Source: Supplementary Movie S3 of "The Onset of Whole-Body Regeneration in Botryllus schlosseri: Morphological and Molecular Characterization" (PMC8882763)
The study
The authors remove all zooids (adult individuals) and peribranchial buds from colonies of the colonial tunicate Botryllus schlosseri by microsurgery and study how the remaining colony responds. What remains is mainly the tunic (soft shared matrix) and a network of vessels with blind tips called ampullae, through which hemocytes circulate.

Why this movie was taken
Operated colonies were filmed whole, at 18°C in filtered seawater, with a camera and 100 mm macro objective, one photograph every 5 min for up to 8 days. This is a single-panel, digitally magnified area of one colony. No fluorescent marker is described for these movies. A white circle marks the place to follow. The printed label reads "0 to 8 days after injury"; no scale bar is visible in the two frames checked.

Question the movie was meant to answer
What happens over time at the circled place and in the surrounding tunic and vessels after the surgery?

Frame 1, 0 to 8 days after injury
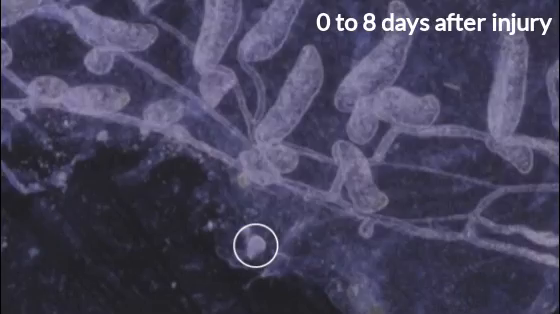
A *Botryllus* colony is a set of genetically identical zooids embedded in a shared tunic and joined by epithelium-lined vessels that end in blind, contractile ampullae. Normally the zooids feed and their hearts drive hemocytes through this network, helped by ampullar contractions, while each generation is replaced by buds from the zooid body wall. Here surgery has taken away both zooids and peribranchial buds, so the experiment asks whether the remnant can rebuild a body, and from which cells: circulating hemocytes, vessel epithelium or tissue left behind in the tunic.

At the start the vascular remnant looks largely intact. Plump, granular ampullae, probably filled with hemocytes, still connect to branching vessels, and a long vessel runs along the edge of a dark, ragged gap that is probably where zooids were cut out. I can see no organized zooid. Scattered specks and shreds along that edge are probably debris and torn tissue.

The circled place holds a small, compact, dense body in the tunic beside the wound. It shows no clear connection to a vessel, so a surviving fragment of zooid or bud tissue outside the circulation is my leading guess. A hemocyte cluster or a severed vessel stump is also possible, and one frame cannot tell whether it is alive.

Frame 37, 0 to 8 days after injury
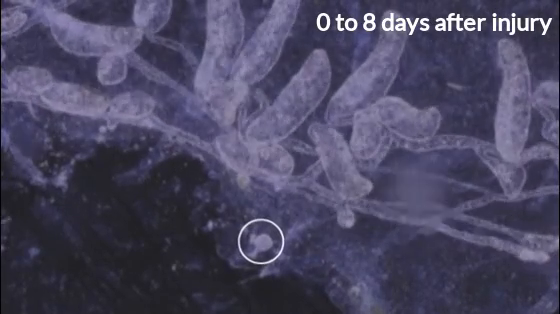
The vascular remnant is remodelling while staying hemocyte-filled. A fork in the vessels beside the wound shifts toward the central ampulla cluster, and neighbouring ampullae crowd together at their bases. A small side ampulla extends until its blind tip meets or overlaps a vessel below; a single view cannot show whether they fuse. The shift is gradual and differs between structures, while specks in the wound stay nearly still, so this is more than whole-colony drift. Shortening of the vessel epithelium, with ampullae pulling on the tunic, is a likely cause.

Vessel walls now stand out as paired outlines around scattered grains, where the contents earlier looked more uniform. That could mean sparser or slower hemocytes, but one photograph at a time cannot measure flow.

The circled body remains compact and looks slightly rounder, with a fainter lobe beside it. It moves a little toward the vessels without clear growth or a visible connection. Its persistence fits a surviving fragment, but does not show regeneration.

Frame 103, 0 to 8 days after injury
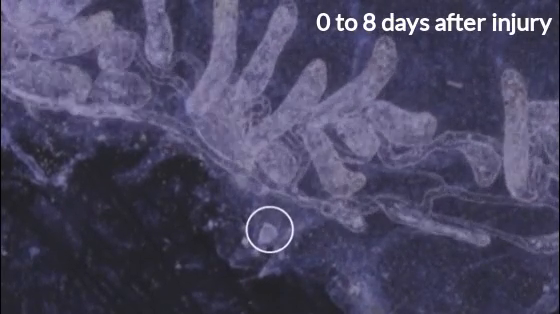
The vascular remnant keeps condensing, drawing ampullae into tighter groups and redistributing its contents. Beside the wound, an ampulla swells, shortens and presses against its neighbours, then slims again and draws clear by the end, while several central ampullae grow thinner. Because the swelling reverses, blood shifted by ampullar contraction explains it better than lasting reshaping of the epithelium. Beneath the wound-edge vessel, a small bulb lengthens into a stalked ampulla.

One blind-ended vessel pulls back toward the central cluster, quickly at first and then slowly, and fills with dense contents on the way. Nearby vessels become wavy rather than taut, so vessel shortening, which I favoured earlier, cannot be the whole story: their ends are probably being drawn together faster than they shorten, leaving slack. Brownish grains become more evident at some ampullar tips, possibly pigment cells collecting there.

The circled body loses its crisp round outline, ending fainter and more angular as it edges toward the vessels. It shows no growth, visible chambers or clear vascular connection. It may be reorganizing, degenerating or turning out of focus; its persistence still does not show regeneration.

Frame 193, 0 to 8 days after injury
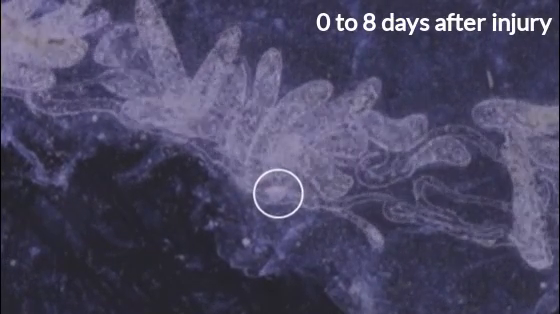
The circled body travels to the base of the ampulla cluster, then stops advancing as its outline meets the vasculature. It approaches steadily while a bright speck beside its starting place barely moves, so bulk tunic shrinkage alone does not explain the journey. A fine tether, local pulling by vessels or the body's own motility could. It looks compact and rounded again on the way, which weakens my degeneration reading, and ends broader and flatter. That could be attachment, the likely first step to a blood supply, or simple overlap; no chambers or heartbeat are visible.

Around it, the vasculature condenses further. Tall ampullae shorten into a dense rosette, while a blind vessel nearby loses its dense contents and becomes a pale outline, probably as hemocytes are displaced. A neighbouring vessel bends into a hairpin, fitting slack, and a large ampulla farther along extends, so remodelling is not uniform retraction.

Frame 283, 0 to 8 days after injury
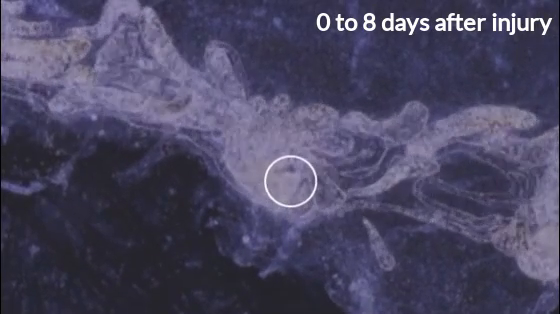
The vasculature now regresses sharply around the circled body. The central ampullae shorten into small knobs on a dense mass, while the tall ampulla farther along withdraws its upper tip until only a pigmented stub remains. Its brownish grains grow denser as the tip retreats, so pigment cells are probably being concentrated in a shrinking space. The hairpin vessel persists, so loss is selective.

The small ampulla beside the wound thins at its stalk and parts from the cluster about halfway through the interval. The freed piece then tapers and draws away as the cluster contracts, so its stalk probably pinched off under tension. By contrast, another large ampulla reaches inward and then slides in as a whole, bringing its outer tip into view, until its inner end seems continuous with central vessels. This could be overlap rather than fusion.

The circled body stays with the contracting mass, supporting attachment over chance overlap. It becomes broader and less distinct, with a darker patch beside it. That could be an early cavity or merely a gap between folded vessels; I see no definite zooid organs.

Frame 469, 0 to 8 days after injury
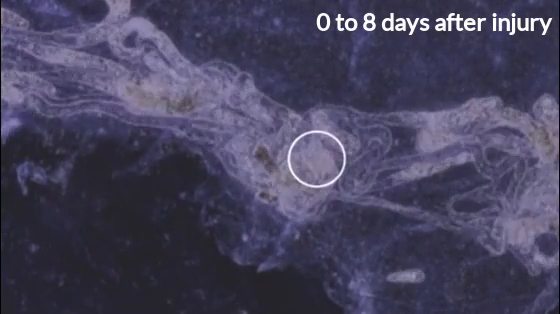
The vascular mass now loosens instead of simply condensing further. Ampullae around the circled body briefly lengthen into stubby fingers, then shrink, and the opaque mass thins until individual vessel outlines show. Hemocytes have probably moved elsewhere, or cells have been lost. Brown material gathers into dark clumps beside the body, either pigment cells or phagocytes loaded with remnants of resorbed tissue.

Away from the wound, vessels draw out into long, parallel tubes. Toward the neighbouring mass, the hairpin shortens into a smaller loop while a connecting vessel narrows to a taut strand, so two contraction centres may be pulling against each other.

The detached ampulla curls into a hook, then straightens into a shorter rod lying at a new angle. This suggests that its epithelium is still alive and contractile without a visible blood supply.

The circled body reappears as a pale, lobed patch within the thinning tissue. The dark patch I considered an early cavity does not persist, which favours a gap between vessels. Survival or growth is plausible, but neither organs nor a heartbeat can be seen.

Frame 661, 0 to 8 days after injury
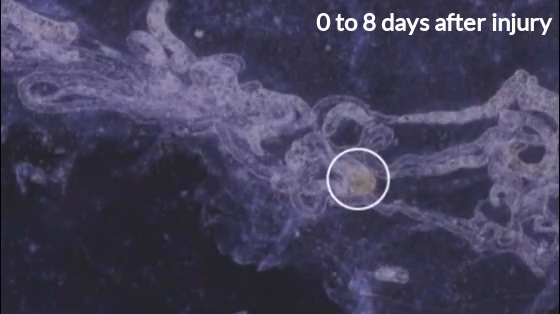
The circled body now becomes a distinct, pigmented structure as vessels thin around it. Pigment first appears as a diffuse patch inside the pale tissue, becomes strong quickly, then settles into a rounded mass on the side away from the wound-edge vessels, leaving a paler lobe behind. Nearby dark clumps fade over the same period, so pigment cells or debris-laden phagocytes may be moving into it, although pigment made locally is also possible. Developing *Botryllus* buds and gut tissue can be pigmented, so this favours a fragment organizing into a body, but I see no heartbeat or siphons.

The body shifts outward, perhaps pulled by the vessels converging on it; whether any supplies blood is unclear. The hairpin is drawn into the neighbouring network as a small loop, while a vessel beside the body winds into a coil and the one above it bows into a ring. Tubes farther from the wound buckle into loops. One ampulla there curls, then straightens, so the vasculature is still actively reshaping. The detached ampulla shortens and thickens slightly but keeps its area and brightness, so it is rounding up rather than visibly being resorbed.

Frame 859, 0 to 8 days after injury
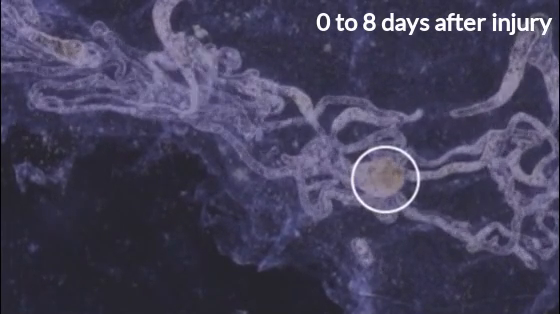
The circled body is now growing into a larger, rounder mass, the strongest sign so far of a developing body. Its pigment covers a nearly constant area at first, then spreads late from one side across most of the body, and the pale lobe is absorbed into a smoother outline. A vessel from the neighbouring network now reaches its margin, probably supplying hemocytes, though overlap remains possible. Fine spoke-like processes surround it late on; they could be short vessels or tunic drawn into folds. I still see no siphons or heartbeat.

Above it, a taut connecting vessel narrows to a neck and separates. Both ends look closed, with no visible spill, and the gap stays small before widening late as the far segment withdraws. This fits pinching and epithelial sealing under tension better than a sudden tear.

Elsewhere the opaque vascular mass resolves into slender tubes and the ring above the body opens out, so remodelling now includes unfolding. Brown clumps in the neighbouring network condense, then disperse. The detached ampulla turns by roughly a right angle and grows shorter and plumper, but loses neither area nor brightness. It is therefore probably a sealed, living epithelial sac that is contracting, rather than one being resorbed.

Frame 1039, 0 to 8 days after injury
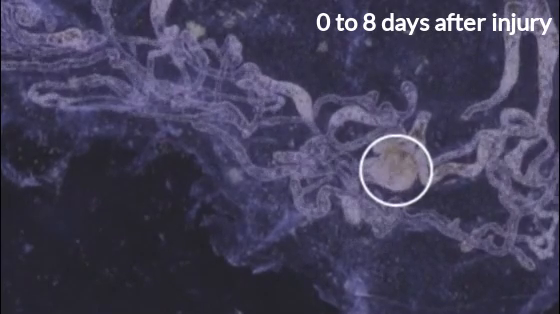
The circled body is enlarging and apparently gaining its own vascular connections, as expected of a developing zooid, though I still cannot identify siphons or a heartbeat. Its even pigment breaks into streaks and a darker patch beside paler tissue, probably internal partitioning such as folding gut or chambers, though overlying vessels contribute.

A small bump on its outer side lengthens steadily into a blunt, pigment-speckled process, probably a new ampulla. The vessel from the neighbouring network thickens, fills with brownish grains and curves along the body's margin, which strengthens the case for a blood supply. A dark gap opens beneath the body as it separates from the vessels below.

The detached ampulla moves toward the cluster, quickly midway, and ends plump against its vessels, with denser contents than when it arrived. It held its size and brightness while isolated, so it is probably alive and may be rejoining, but fusion is not shown. The near stump of the severed vessel curls into a hook, while the wound-side mass keeps unfolding into separate tubes.

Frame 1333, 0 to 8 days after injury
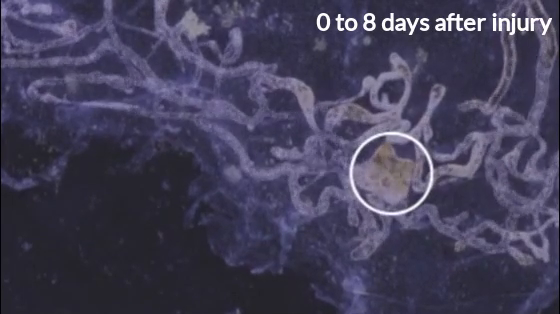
The circled body is changing from a rounded mass into an angular, polarized form, probably a developing zooid. Pigment concentrates on its outer side, leaving the opposite side paler with small dark spots. Late in the interval that outer side rises into two corners with a concave margin between them as a gap opens to the vessels above. These could be siphon rudiments, but tension at attachment points could also draw out corners; I see no openings or heartbeat, and contraction or rotation could contribute.

The outer process lengthens into a slender stalk with a bulbous tip, typical of an ampulla. The widening gap shows its base continuing into a thin vessel beside the body, so I should correct my reading that it grew from the body. The neighbouring vessel now bends sharply and ends near that strand, leaving its blood supply unproven.

The returned ampulla stays packed at first, then loses its dense contents and becomes a pale, outlined ampulla like its neighbours. Draining into the network after rejoining would explain this, though breakdown of its contents is possible. Other blunt ampullae extend below, and the hooked stump curls into a ring. The tall outer ampulla thins, its grains more concentrated, and its lower end finally meets the neighbouring network, though fusion is uncertain.

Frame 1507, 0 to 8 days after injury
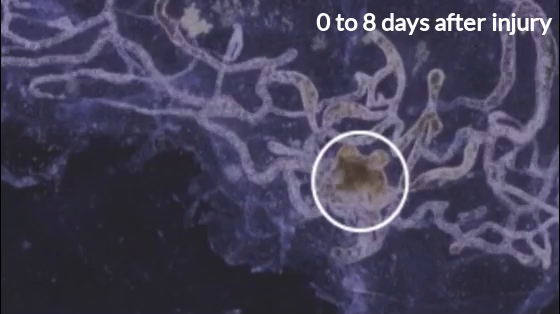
The circled body is now organizing like a zooid, and its two corners have probably become oral and atrial siphon rudiments. They round up early into separate knobs with narrowed bases and keep that form while the notch between them stays clear of vessels. This weakens my idea that tension was drawing them out, though no opening or beating heart is visible, so feeding and a working circulation remain unproven.

The body steadily broadens and shifts toward the wound. Its centre darkens and pales repeatedly, then becomes darkest at the end, perhaps through contraction, folding or developing gut; sharper late contrast may add to this. A pale, granular skirt spreads around its lower side, probably tunic and short vessels.

The tapered neighbouring vessel lengthens after the retreating body, which supports attachment, but not yet blood flow. Grains collect in the outer ampulla's bulb and forked base as its neck thins, while the ring above uncoils into an upright vessel.

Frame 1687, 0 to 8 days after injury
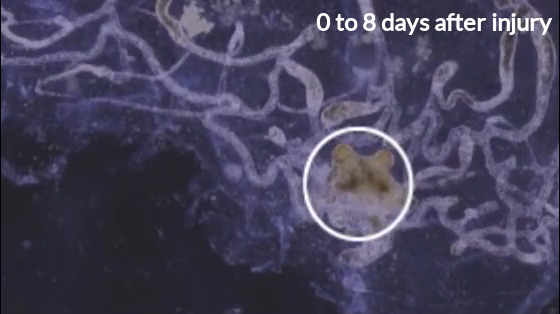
The circled body is becoming a broader, more internally divided zooid-like form, which strengthens the siphon-rudiment reading. Both knobs persist while the body widens, and the smaller one enlarges until they form a nearly matched pair with rounded, defined rims. Its single dark centre first stretches into an oblique band, then separates into two patches on the side away from the knobs. Partitioning of gut and pharynx probably explains this, though folding or contraction could too. I still see no clear openings or heartbeat, so feeding is unproven.

Around it, the vasculature is thinning selectively. The upright vessel above withers, leaving a grain-filled sac that tapers toward thin strands. The outer ampulla's forked base loses its grains and narrows, while its bulb ends on a wavy tube leading to the large outer vessel; hemocytes have probably been rerouted. The tapered neighbouring vessel still points at the body but becomes paler, so its blood supply remains unproven.

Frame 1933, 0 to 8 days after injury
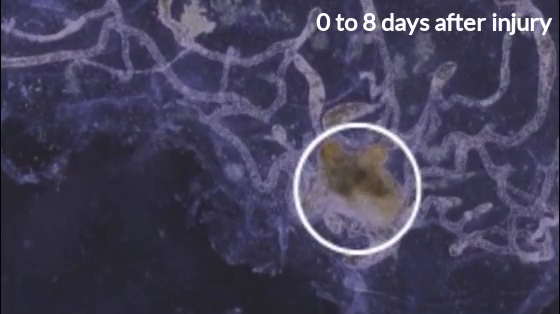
The circled body keeps growing as a zooid-like form, mainly away from its paired knobs: its pigmented tissue spreads obliquely into the pale skirt. The knobs persist and deepen in pigment, still fitting siphon rudiments. The two inner patches join through a central dark spot, then merge into a broad dark area reaching the base of one knob. My earlier reading of them as separate compartments was therefore too firm. Thickening gut and pharynx walls, pigment build-up or overlapping folds could all darken the centre. Small looped vessels show more clearly along its lower margin, but I see no heartbeat or open siphon, so circulation and feeding remain unproven.

The vasculature keeps thinning as the body enlarges. A long, slender loop beside the wound fades early and is lost, the ampulla below the body shrinks back beneath it, and the wavy outer tube straightens and loses its grains. Resorption probably frees cells and nutrients for the growing body, but that transfer is a guess.

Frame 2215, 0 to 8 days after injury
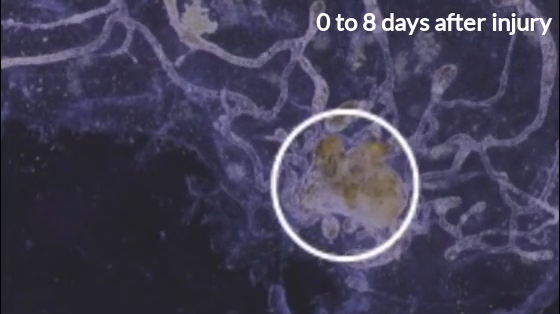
The circled body is filling out and its tissue is spreading, so it looks more like a zooid with a distended body than a compact bud. The broad dark centre fades unevenly to about a third of its extent, with a partial rebound on the way, and breaks into scattered specks as the flank away from the wound bulges into a smooth curve. I had suggested thickening gut walls or pigment build-up, but this reversal fits unfolding or inflation better, with pigment cells spread through the body wall. Dispersal of debris-laden cells is also possible. The paired knobs persist as the notch between them deepens, still favouring siphon rudiments, though no opening or heartbeat is visible.

Below the body, a looped vessel resolves into a rounded, stalked ampulla, and fine vessels ring its wound side, probably forming a local vascular bed. The near limb of the V-shaped vessel beside the wound steepens toward that bed and passes under the drawn circle, so I cannot tell whether it is lost.

The old network keeps shrinking: two thin connecting vessels break and withdraw into stubs. The grain-filled sac above persists, dipping its blunt end toward the body, although the drawn circle covers its middle. Remodelling therefore favours vessels around the growing body, although blood flow remains unproven.

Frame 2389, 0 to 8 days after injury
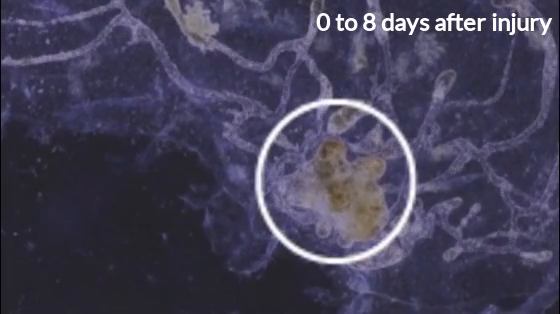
The circled body is changing from a distended form into a longer, more sculpted one, as expected if its body wall is shaping around internal organs. The flank away from the wound gradually draws in while the end opposite the knobs extends, and both knobs stand out further on narrower bases. The larger one now has a dark centre within a brighter rim, suggestive of a siphon opening, but I cannot tell pore from pigment and see no heartbeat. Dark patches regroup along the wound-side flank and in the extending end, so the earlier dispersal was partial or temporary; folding gut or moving pigment cells could explain this.

The grain-filled sac above tilts further and points its plump blunt end at the knobs. A wound-side vessel ends closer to the fine vascular bed, but part of that change comes in one sudden step shared by vessels on both sides of the body, while a flap of the wound margin comes into view. The tunic as a whole was probably displaced, so this step is not evidence that the bed pulled the vessel. The stalked ampulla below shrinks, and outer branches thin, leaving one small piece nearly isolated. Remodelling still favours the body's surroundings, with blood flow unproven.

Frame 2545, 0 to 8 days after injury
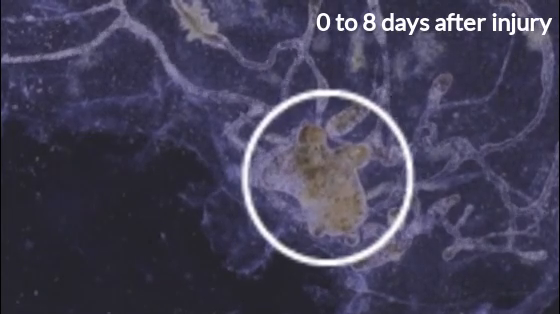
The circled body is taking on a smoother, more zooid-like shape, probably as its epithelial wall stretches over organs still forming inside. Its blunt end opposite the knobs broadens and pales. The dark inner band breaks up there first, leaving fine specks scattered over a translucent surface, as if pigment cells were spreading through the body wall. Mottled dark tissue remains at the base of the larger knob, possibly gut or pharynx. The smaller knob lengthens into a tapering tube, consistent with a siphon, but its tip still overlaps a nearby vessel, so tethering could contribute. No definite opening or heartbeat is visible.

The grain-filled sac above lengthens until it touches or overlaps the larger knob. On the wound side, the fine vascular bed draws out into a fan joined to the body, perhaps anchoring it as it shifts that way. Vessels beneath the body shrink and separate from it. The nearly isolated outer piece now lies against its neighbouring branch, so it may not have been lost.

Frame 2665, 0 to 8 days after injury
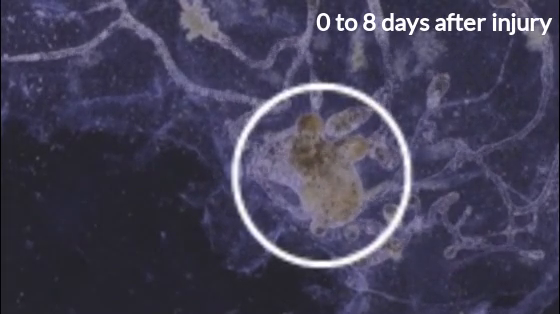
The circled body is reorganizing rather than growing, and probably separating its organs from its body wall. Dark tissue draws out of the flank and gradually gathers into a compact patch at the bases of both knobs, while the opposite end stays pale, speckled and rounded. Pharynx or gut folding there would fit, as would pigment-cell movement. Both knobs keep narrow necks, supporting siphon rudiments, but I see no clear opening or heartbeat.

The wound-side fan broadens as the body shifts toward the wound, and it may be pulling the body along. Two small round ampullae below become distinct, one clearly apart from the body. The vessel above the larger knob thins and withdraws to a small bulb. The outer ampulla and the coil below it both persist, with grains still gathered toward the ampulla's tip. The grain-filled sac stays full beside the knob, without shown fusion. A vessel that already met the far flank when the interval began keeps its contact as the body moves, so attachment is likelier than chance overlap, but a blood supply is still not shown.

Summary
A *Botryllus* colony shares one vascular network, lined by epithelium and filled with hemocytes, so tissue left after its zooids are removed may still be nourished. The label gives only a 0 to 8 day span, so I order events by their place in the movie and do not date them. At the start, plump ampullae and branching vessels survive beside the wound, and a small compact body lies in the tunic without visible vascular contact. Within the first tenth, the ampullae shorten and crowd together and the body travels into that mass. By about a fifth of the way through, the mass has loosened into tubes and the body has become pigmented. It then rounds up, enlarges and becomes polarized, and near the midpoint it forms two knobs, probably siphon rudiments. Its pigmented area grows roughly eightfold by about two thirds of the way, then only slowly. Late on it lengthens into a zooid-like form, dark tissue gathers at the knob bases, and vessels thin selectively. A surviving fragment probably used the vascular bed as a site for regrowth, but I saw no heartbeat, open siphon or blood flow.

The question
The movie answers partly. At the circled place, a small body outside the vessels (first frame shown) moves into a contracting vascular mass (second), becomes a rounded pigmented structure (third), and develops into a zooid-like form with paired knobs (fourth and fifth). Around it, vessels condense, unfold and thin selectively, with fine vessels close to the body. A whole-colony movie from the same study shows ampullae retracting throughout, so the condensation is a general response to surgery rather than one caused by the body. Regrowth from an extravascular fragment fits independent work, in which small unpigmented buds missed by surgery moved through the tunic, rejoined the vessels and became the new zooids [PMC8675491]. The gap is the second frame, where the body becomes indistinct, so a contribution from vessel cells or hemocytes cannot be excluded. Functional regeneration, tissue identity and exact timing are not shown.

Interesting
First, the body moves to the vessels before it visibly grows, while a nearby speck barely moves. Others found that a leftover bud had to rejoin the vasculature to develop further [PMC8675491], so contact may permit growth here too. I am fairly sure of the movement, but not of its cause. Labelling fragment and vessel epithelium differently, then cutting the nearby vessels, would test this.

Second, a detached ampulla curls, straightens and rounds up while keeping its size and brightness, then returns to the cluster, where its dense contents disappear and a pale ampulla remains. It may have stayed alive without perfusion and then rejoined and drained, although cut-off pieces of *B. schlosseri* vasculature are reported to die [PMC8675491]. I am fairly sure it persisted and unsure about fusion. Isolating ampullae by laser and injecting fluorescent dye into the neighbouring network would test both.

Third, a taut connecting vessel narrows and separates without visible spill, while other branches thin as the body grows. Vessels may be pruned by tension or lost flow, releasing material for regrowth. I am fairly sure loss is selective, but nutrient transfer is a guess. Flow imaging, cell-death staining and tracing labelled vessel cells, with and without a growing body, would test it.

